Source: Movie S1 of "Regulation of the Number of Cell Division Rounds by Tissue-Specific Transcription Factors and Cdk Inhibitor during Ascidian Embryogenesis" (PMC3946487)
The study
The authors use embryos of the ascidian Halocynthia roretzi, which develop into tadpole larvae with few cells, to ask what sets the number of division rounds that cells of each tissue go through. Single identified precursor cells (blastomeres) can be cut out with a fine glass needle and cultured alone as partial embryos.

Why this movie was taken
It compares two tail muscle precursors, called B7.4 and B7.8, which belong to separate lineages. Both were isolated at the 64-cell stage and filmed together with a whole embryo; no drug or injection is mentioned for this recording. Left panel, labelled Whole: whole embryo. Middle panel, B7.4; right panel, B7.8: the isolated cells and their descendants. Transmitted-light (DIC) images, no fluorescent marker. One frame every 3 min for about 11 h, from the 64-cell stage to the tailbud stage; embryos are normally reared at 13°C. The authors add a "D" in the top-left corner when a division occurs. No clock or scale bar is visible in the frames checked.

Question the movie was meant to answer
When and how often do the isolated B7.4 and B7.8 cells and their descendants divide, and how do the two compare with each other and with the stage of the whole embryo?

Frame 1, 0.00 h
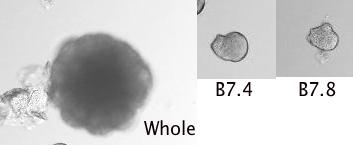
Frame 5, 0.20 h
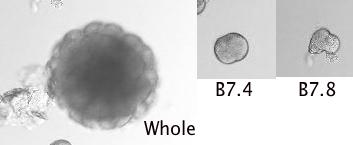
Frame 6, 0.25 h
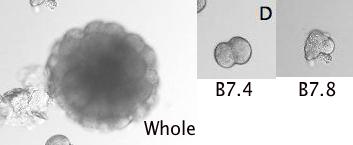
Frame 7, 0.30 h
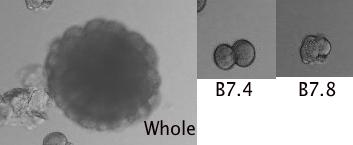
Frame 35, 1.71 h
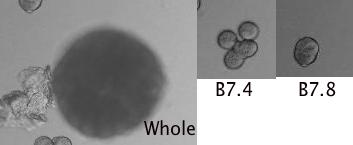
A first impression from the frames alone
Cycle length may follow cell volume rather than lineage, round number or developmental time alone. Seen in frames: B7.4's daughters cycle in about 1.36 h (0.25 to 1.61 h) and its four descendants in about 2.4 h (1.61 to 3.97 h). B7.8's daughters take about 2.6 h (1.05 to 3.62 h). Cells of the same generation therefore differ almost twofold between lineages. B7.8's long cycle also starts before B7.4's long cycle, yet is no shorter, so a single slowing shared clock does not fit neatly. Inference: B7.4 starts clearly larger. My notes put its volume at 1.5 to 1.8 times that of B7.8, and by eye in the contact sheets it could approach 2. Two B7.8 daughters would then be similar in size to four B7.4 descendants, and those are the two classes with matching long cycles. The final eight and four cells also look alike in size, so stopping could fall near one size too. Established knowledge: nucleus-to-cytoplasm ratio lengthens cycles in several early embryos. Lineage-specific gene programmes or Cdk inhibitors could give the same numbers, and there is one isolate of each.

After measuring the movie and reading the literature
Smaller muscle precursors divide more slowly: size or timing?
In one filmed pair of sea-squirt muscle precursors, cells of similar size from the two families had roughly similar division times, but no experiment here tests whether size is the cause, the earlier divisions do not follow size, and a gene programme switching on in both families together fits as well.

No test of cause is possible here: nobody changed the volume of these cells and timed them, and the film holds one isolate per lineage.

What is seen is sound. Marked divisions with visible furrows give 81 min for B7.4's daughters, 141 for its granddaughters and 153 for B7.8's daughters; the paper's five-recording means are 88, 154 and 174 min. The last B7.4 round is spread over about 12 min, so the movie cannot separate 141 from 153 min.

The size match, guessed by eye, survives measurement. B7.4 has about 1.8 to 1.9 times the volume of B7.8. A B7.4 daughter has 0.90 of the volume of B7.8 (0.83-0.99), a granddaughter 0.93 of a B7.8 daughter (0.84-1.02), and final cells 0.92 (0.77-1.11). Summed volume is conserved across generations, so the fits are credible within one 2D view.

Whether size sets tempo is another matter. After the 64-cell stage, 3 of 3 mother-to-daughter steps lengthen and 8 of 10 pairs of cycle classes put the smaller cell slower. The two exceptions are the two size-matched pairs, where B7.8's cell is slower though not smaller. Before the 64-cell stage only 1 of 4 steps lengthens, although cells shrink at every one: 16-cell mothers take 85 min, much smaller B7.4 takes 70, and B6.4 at 97 min is no faster than its smaller daughter B7.8 at 95. Size alone fails there, and a lineage difference already exists before isolation.

A shared timetable is not excluded, contrary to the first reader. Both long cycles follow the 110-cell stage, when the inhibitor CKI-b appears in both lineages. In Phallusia the mitotic brake Wee1 starts in muscle precursors at the 112-cell stage. With a common late gate the earlier starter takes longer, as B7.8 does: it starts 33 min earlier and ends 21 min earlier. Lineage tempo plus this shared slowdown is my best explanation, at about 60%, also causally untested.

The paper plots the timings, notes the size difference, rejects size as the stopping signal because half-sized embryos make normal muscle number, and leaves the cycle-length difference unexplained. It does not relate volume to length in any figure, all of which I opened. Scaling of cycle length with blastomere volume, by lineage, is known in C. elegans. What remains new is the size match across one round, in one pair of isolates. Timing these cycles in half-volume embryos would decide: unchanged lengths would refute the size reading.

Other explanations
A. Volume or N/C ratio sets cycle length across lineages (about 15% as main cause). For: in 3 of 3 mother-to-daughter steps after the 64-cell stage the smaller cells take longer (70 to 88, 88 to 154, 95 to 174 min), and 8 of 10 class pairs order by volume. Against: only 1 of 4 earlier steps lengthens (85 to 70, 70 to 70, 97 to 95; only 85 to 97 lengthens) though cells shrink at each; both size-matched pairs fall the wrong way, the B7.8 cell being 8% and 13% slower while the same size or slightly larger. That sign is weak for the second pair, whose size range includes 1. Half-volume embryos make normal muscle number (paper's ref 4, via), evidence on stopping and not on cycle length.
B. Lineage factors alone, such as the authors' suggested postplasmic/PEM RNAs (about 20%). For: the difference predates isolation; fate-converted sisters keep their own lineage's round number (B7.3 gives 3 rounds, B7.7 gives 2 with MEK inhibitor, Table 1; with Tbx6, 70% and 54%, Fig 3). B7.7 is also smaller than B7.3, so this does not separate lineage from size. Against: does not by itself explain both lineages lengthening near the same time.
C. Isolation damage to B7.8 (under 5%): ragged start, but the lineage is also slower in whole embryos and over 5 recordings.
D. Panels at different magnification (under 5%): final cells similar here, and the paper says larval muscle cells are similar in size.

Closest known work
Nearest: PMC4309120 (opened, parts). C. elegans cycle duration is a power law of cell volume, with lineage classes (1.2, 0.81, <0.39 in radius), and it cites an inverse radius-squared relation in Xenopus after MBT. Same: smaller blastomeres cycle longer, by lineage. Different: worm, many cells, 3D volumes; causality stated as not shown.
PMC3946487 (opened, source): same timings and qualitative size difference; no volume-versus-length comparison.
PMC5319837 (opened, passages): ascidian cycle asynchrony depends on beta-catenin and Wee1; supports the gene-programme explanation.
PMC8691831 (opened, passages): volume asymmetry at the 8-cell stage; passages seen give no cycle-length relation.
PMC7237864 (opened, keyword passages) and PMC4690324 (opened, keyword search without match): no volume-versus-length result found.
What is left as new: a size match across a one-round lag in one pair of Halocynthia muscle isolates. The half-egg study (ref 4) was not read directly.

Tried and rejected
Outline segmentation: loose and included debris. First circle fit: missed several cells on the overlay; replaced by a check and stress-tested in a check. A single power law (pooled exponent about -0.66 over five non-independent points): not accepted, local exponents differ. The reader's argument that a shared clock does not fit: rejected, because a common late gate makes the earlier starter's cycle longer (B7.8 starts 11 frames earlier, ends 7 earlier, lasts 4 longer). Fig 4 snapshots as a second isolate pair: rejected, they look like this movie.

